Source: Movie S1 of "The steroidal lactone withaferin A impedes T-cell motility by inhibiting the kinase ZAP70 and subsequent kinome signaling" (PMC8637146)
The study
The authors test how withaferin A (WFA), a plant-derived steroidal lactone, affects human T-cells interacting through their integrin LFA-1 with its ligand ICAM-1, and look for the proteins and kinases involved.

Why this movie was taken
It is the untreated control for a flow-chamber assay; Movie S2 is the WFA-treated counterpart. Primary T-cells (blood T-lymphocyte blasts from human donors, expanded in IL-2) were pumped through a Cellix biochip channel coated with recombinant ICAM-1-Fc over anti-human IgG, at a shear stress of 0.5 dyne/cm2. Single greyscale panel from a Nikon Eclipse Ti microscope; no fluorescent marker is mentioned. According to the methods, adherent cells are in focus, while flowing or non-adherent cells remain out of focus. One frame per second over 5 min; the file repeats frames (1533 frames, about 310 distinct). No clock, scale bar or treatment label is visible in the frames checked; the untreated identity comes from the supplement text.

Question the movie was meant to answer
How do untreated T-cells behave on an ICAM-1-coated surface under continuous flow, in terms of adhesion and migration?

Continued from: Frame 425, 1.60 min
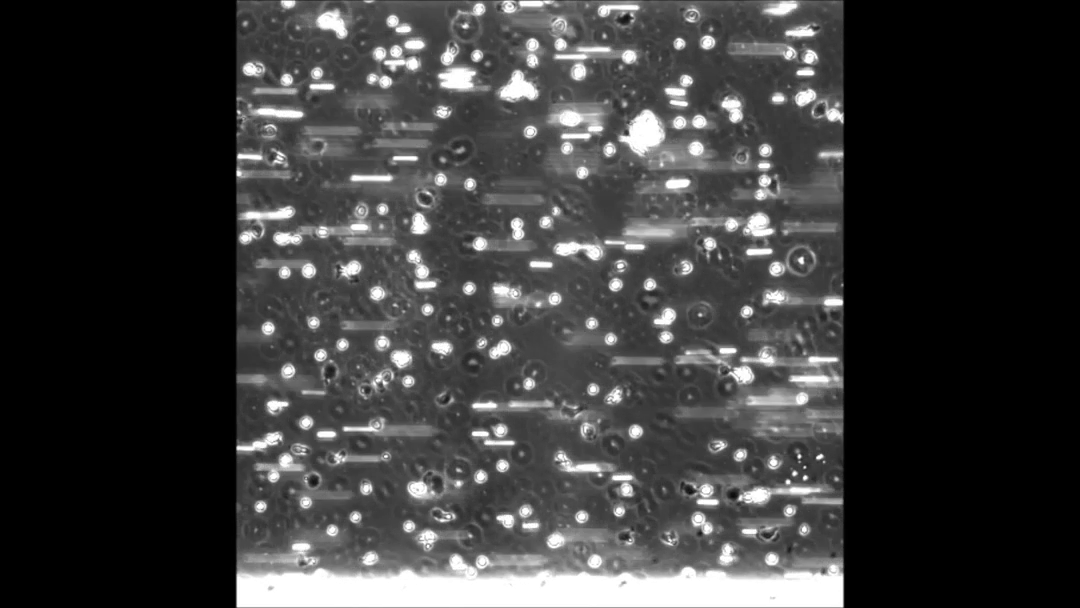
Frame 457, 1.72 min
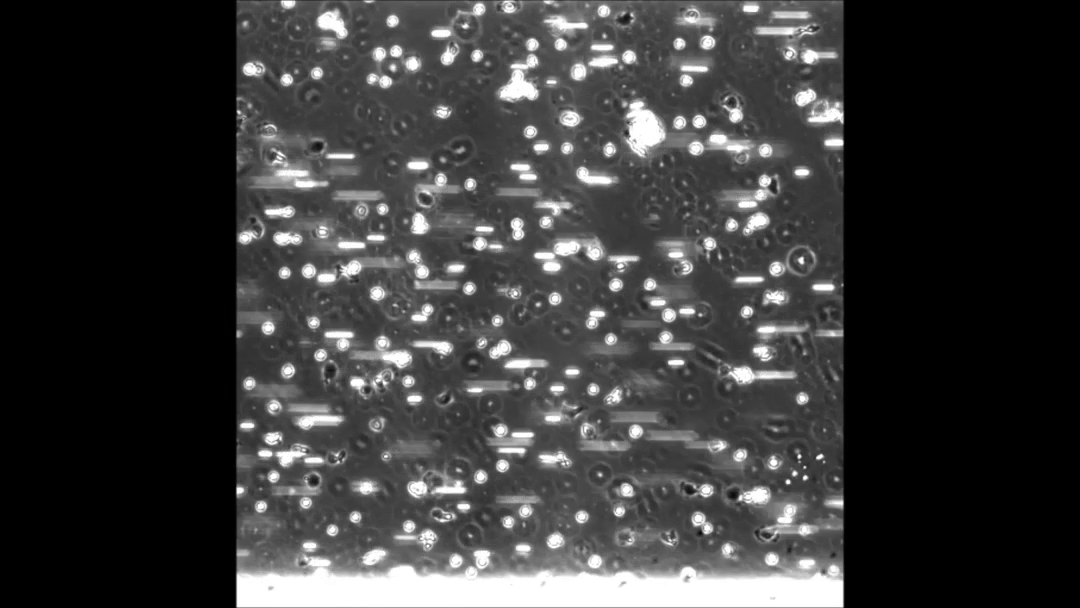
The attached T-cells keep resisting drag for another 7 s, with no detachment. The two arrivals of about 1.16 min have now held for about 34 s, the small cell that stopped below its neighbour in the lower right for about 19 s, and the several cells that stopped just before 1.60 min all remain. Capture therefore produces durable attachments, not just brief tethers.

Passing cells still fail to convert contact into capture. At about 1.64 min, irregular material overlaps a ringed cell just right of centre, but it has cleared by 1.70 min. Bright material over the spiky cell below it at 1.66 min also clears. Both adherent cells stay in place.

Crawling needs bonds to form at the front and release at the rear. The round cells show neither polarity nor net displacement, so their bonds are probably turning over without that bias. Seven seconds alone would reveal only about 1 µm of crawling at 10 µm/min, so this adds little beyond the earlier, longer comparisons. One round cell at the upstream margin is newly visible at the end but needs following.

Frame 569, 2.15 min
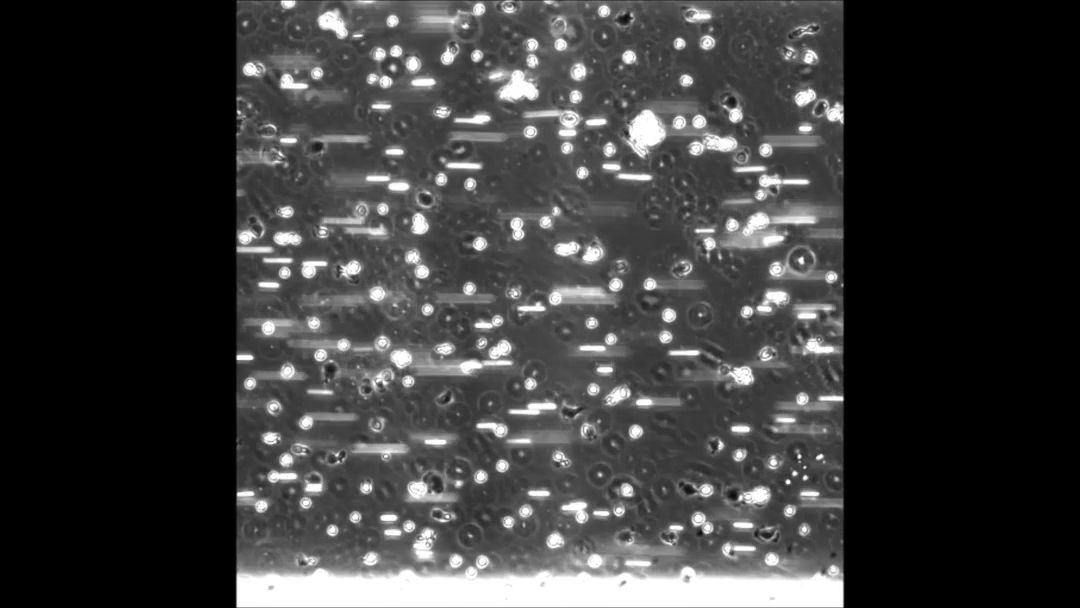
The T-cells keep capturing newcomers while the older attachments hold. An irregular clump lodges just downstream of the largest clump by about 1.86 min and stays for the remaining 17 s. Farther left, a round cell arrests below an adherent one by about 1.93 min and also stays. A few others stop without touching a neighbour, so anchored cells may sometimes help but are not needed.

Some attached cells change shape without leaving. Below centre, the thin dark body that has been widening since the first minute is now broad, with a pointed end. Toward the right, a bright, lobed cell or pair becomes a dimmer, ringed cell after passing material overlaps it. Slow, steady widening in one place fits spreading on LFA-1 contacts better than tilting in the flow; the second could also have lost a partner.

The round cells still show no net displacement. At 10 µm/min they would have crawled about 4 µm in these 26 s, and about 15 µm since 0.63 min. Stationary adhesion, not brisk migration, now clearly dominates among them, perhaps because they have not polarised.

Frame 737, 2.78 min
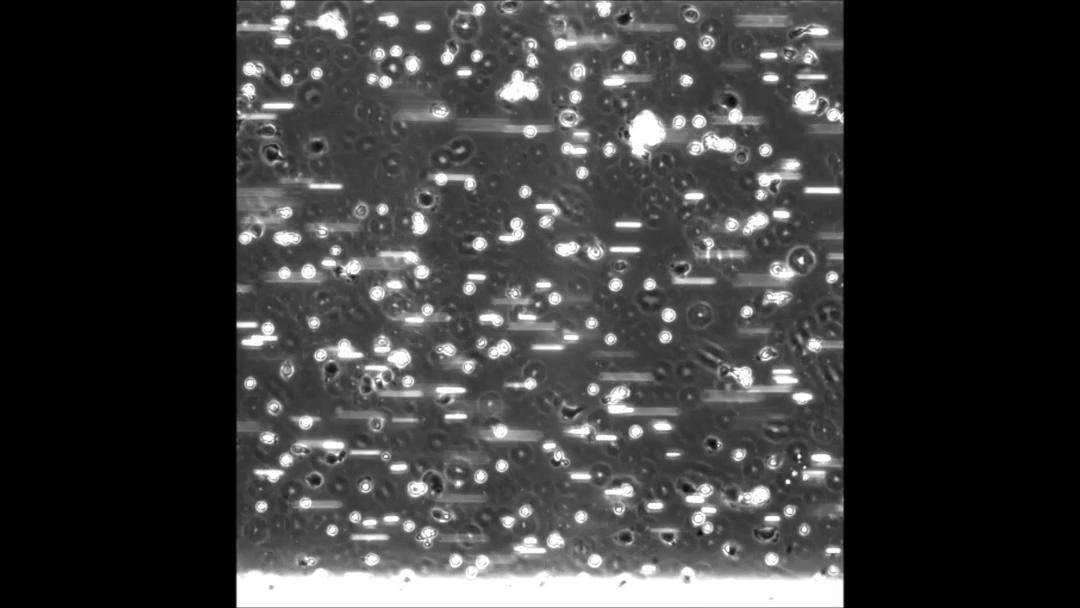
The attached T-cells mostly keep their hold for another 38 s, but a growing number change shape without leaving, the kind of response that should precede crawling. At the upstream flank of the largest clump, a member has drawn out into a long, thin process lying obliquely to the flow by about 2.3 min, and its free tip darkens by the end, probably as it flattens onto the ICAM-1. In the lower left, a compact, bright-rimmed cell has become narrow and pointed by about 2.57 min and is still in place at the end. Actin-driven protrusion from an LFA-1-anchored contact could do this, although drag deforming a loosely held cell could too. Near the left margin, an irregular cell has become a compact dark body by about 2.25 min.

Capture has slowed: only about three lasting arrests occur here, against about eleven in 17 s around 1.5 min, although cells still stream past in similar numbers. The many unchanged round cells argue against brisk crawling: at 10 µm/min they would have moved about 6 µm here, and about 21 µm since 0.63 min, yet show no clear displacement. Adhesion without sustained polarity still dominates.

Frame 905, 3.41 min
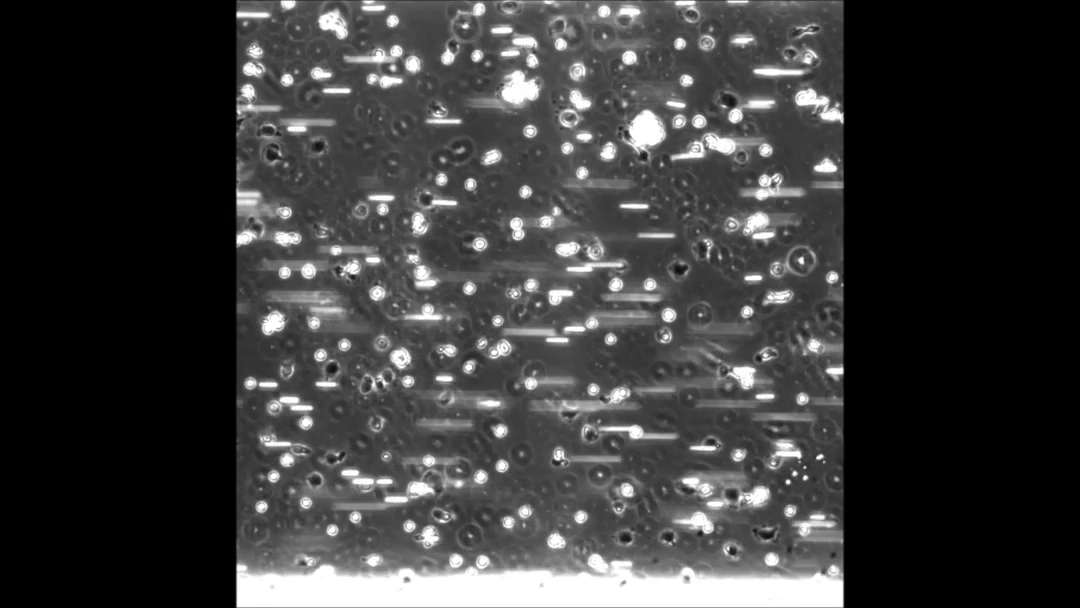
Newcomers still lodge on or beside anchored T-cells, while shape change spreads slowly through the attached population. Near the upstream margin, a round cell sits alone until about 3.10 min. By 3.20 min a clump occupies its spot, and it stays for the remaining 13 s while streaming cells are replaced. The anchored cell may have served as a stop, through slowed flow or cell-cell bonds.

The process at the largest clump's flank gains a broad, dark foot at its tip by about 3.2 min, so a clump member is probably spreading outward onto the ICAM-1 while still joined to the rest. Other attached cells lose their bright rims in place: an elongated cell in the upper left, a cell below centre and, only at the end, a round cell right of centre. The ringed cell that darkened earlier remains dark, so passing material was not just hiding it. Flattening on LFA-1 contacts is likely, though damage or tilting could look similar.

At 10 µm/min, cells would have crawled about 28 µm since 0.63 min. Most tracked round cells show no such displacement, so stationary adhesion still dominates.

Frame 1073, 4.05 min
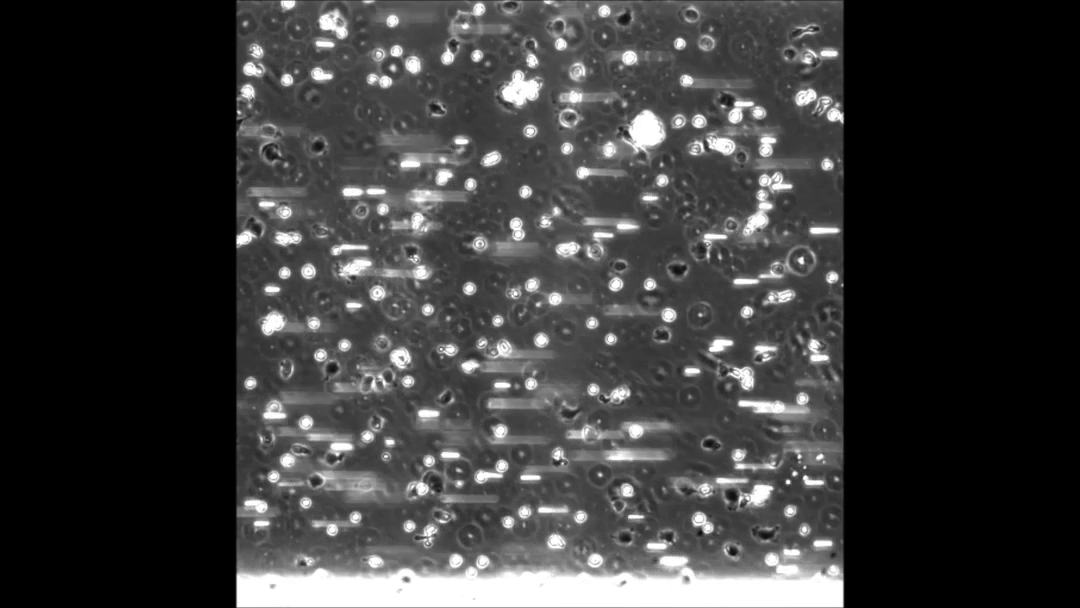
Spreading, rather than crawling, seems to be the slow response of the anchored T-cells. The cell right of centre that had begun losing its bright rim darkens steadily, is an irregular dark body by about 3.84 min and stays in place. A cell left of centre also turns dark and irregular by the end. Such gradual loss of rim fits LFA-1 contacts enlarging as actin pushes the membrane outward, though damage would look similar. Lower on the left, a bright irregular cell or clump ends thin and branched, perhaps extending processes or having lost a partner.

Capture continues: a round cell in the lower right appears by about 3.84 min near an adherent one and still holds 13 s later. Large clumps sweep over an attached pair and a round cell below it at about 3.52 and 3.63 min without dislodging either.

At 10 µm/min, cells would have crawled about 34 µm since 0.63 min, yet the tracked round cells show no such displacement.

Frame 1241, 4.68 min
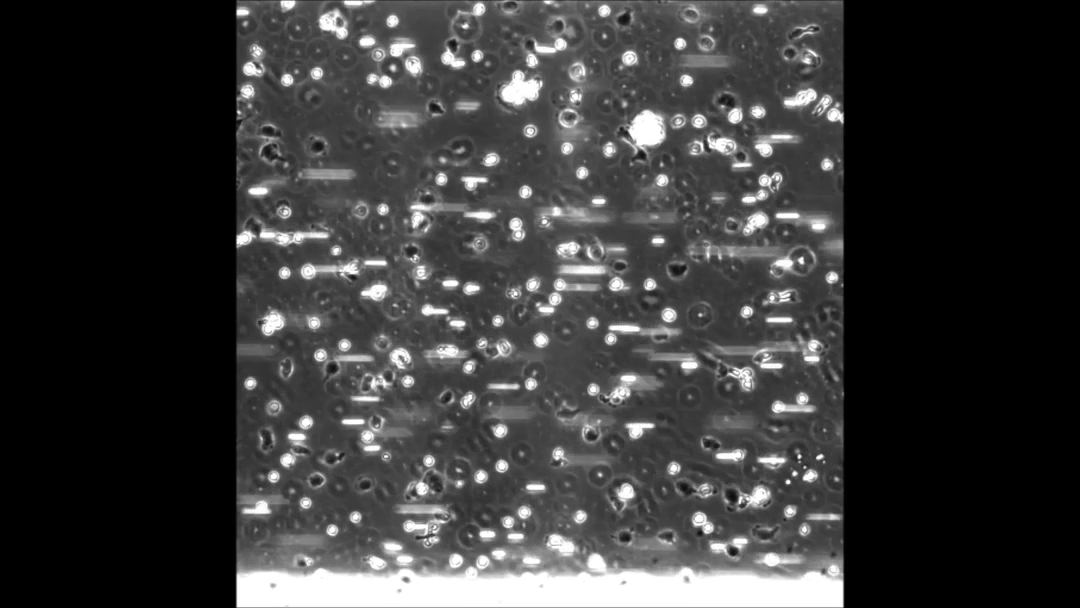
The anchored T-cells keep adding neighbours and losing their compact form in place, and still show no sustained crawling. Just right of centre, a round cell arrests above an adherent one by about 4.26 min and holds for the remaining 25 s or so while streaming cells are replaced. Slower flow beside an anchored cell could have helped, but the surface is now crowded enough that some newcomers must land near others by chance.

Below and right of centre, a ringed cell darkens by 4.15 min, after passing material clears, and becomes an irregular dark body by the end without moving. A pale ring in the upper left also ends dark. Enlarging LFA-1 contacts with actin-driven flattening could explain both, though damage or membrane leakage would likewise dim the refractile rim, and no viability marker separates them.

At 10 µm/min, cells would have crawled about 40 µm since 0.63 min. The many round cells still in place show strong adhesion under flow, with little evidence of brisk migration. Another round cell, at lower right, appears only at the last moment and remains unproven.

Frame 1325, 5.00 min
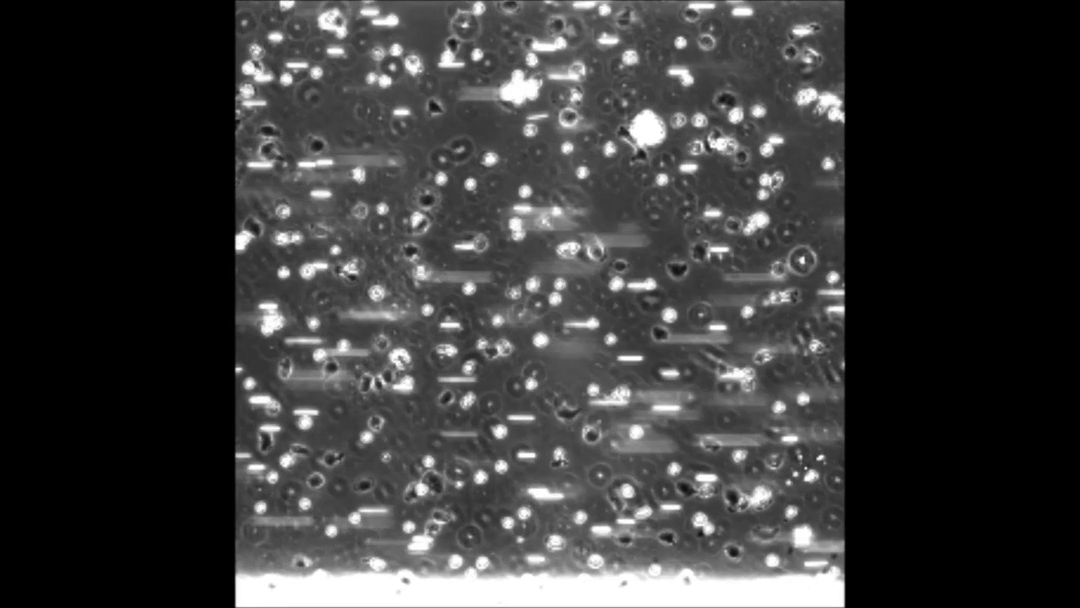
The anchored T-cells complete five minutes under drag still capturing newcomers but hardly crawling. In the upper left of the population, a small cell arrives by about 4.79 min and holds for the remaining 13 s while streaming cells are replaced. The cell that arrested just right of centre by 4.26 min has now held for about 44 s. Both probably rest on several LFA-1–ICAM-1 bonds.

The dark irregular cell right of centre, partly hidden by a streak at the start, is clear by 4.74 min and stays in place. Its changed shape lasts, but spreading and damage remain indistinguishable. The round cells all look filled and brighter at the last moment only; so uniform a change suggests a focus shift, not a response.

At 10 µm/min, cells would have crawled about 44 µm since 0.63 min. Most tracked round cells keep their places, so untreated cells adhere firmly here, with gradual shape change in a minority and little sustained migration.

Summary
T-cells carried by flow arrest when enough bonds, probably LFA-1 to ICAM-1, form before drag carries them on. From other work, talin and kindlin-3 activate LFA-1 and help link it to actin, so the contact can bear force, spread and drive crawling. About 150 cells and clumps were attached from the start, and I found none that clearly left by 5.00 min. About 60 more arrested, each abruptly and without visible rolling, and again none clearly let go. Capture slowed, from roughly 20 per minute in the first two minutes to about 6 per minute later, while streaming cells fell by only about a quarter. Meanwhile roughly two-fifths of the initially bright cells changed their look, many losing their bright rims and becoming dark and irregular in place; total dark area grew two- to threefold. This probably reflects flattening as actin-driven protrusion enlarges the contact, though damage could look similar.

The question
The movie answers it partly. Adhesion is clear: attached cells resist continuous flow for five minutes and new cells join them. Migration is weak. Cells that kept their round form moved by about zero, well under a fifth of a cell diameter in most. A few that darkened shifted by about half a cell diameter, and one near the upstream side left a thin tail as its body moved most of a diameter across the flow, which looks like slow crawling. T-cells on ICAM-1 without flow moved 13–17 µm/min in other work [PMC2994845], and flowing T-cells on ICAM-1, with chemokine and P-selectin present, crawled upstream [PMC6527389]; here no directional preference is established. Perhaps five minutes covers mainly arrest and spreading. There is no blocking control to prove LFA-1 dependence. In the WFA-treated Movie S2 cells also adhere, but few become dark by the end; its brighter exposure makes that comparison only suggestive.

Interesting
First, spreading lags arrest. Several newcomers seen to stop stayed round and bright, then dimmed and turned dark and irregular about 1.5–3 minutes later, so time in contact explains part of the mixture. Yet many cells attached from the start stayed round throughout, so cells may also differ in LFA-1 activation. I am confident of the delay, less so of its cause. Interference reflection imaging with a viability dye and an activated-LFA-1 antibody would separate spreading from death.

Second, newcomers sometimes lodge beside anchored cells, which tempted me to credit slower local flow or cell-cell bonds. Compared with random placement, however, arrests were no closer to attached cells than chance, so crowding explains the pattern. The falling capture rate is more puzzling: the stickiest cells may arrest first, or free ICAM-1 may become limiting. Counting arrests at several densities of ICAM-1 and of cells would test this.

Third, a member of the largest clump's flank draws out a long process by about 2.3 min, and its tip becomes a broad dark foot by about 3.2 min and stays until the end. The change is continuous, so no separate cell lodged there; a clump member is probably spreading onto ICAM-1 while still joined to the others. I am fairly confident. Labelling a few cells and following them longer would show whether they leave.

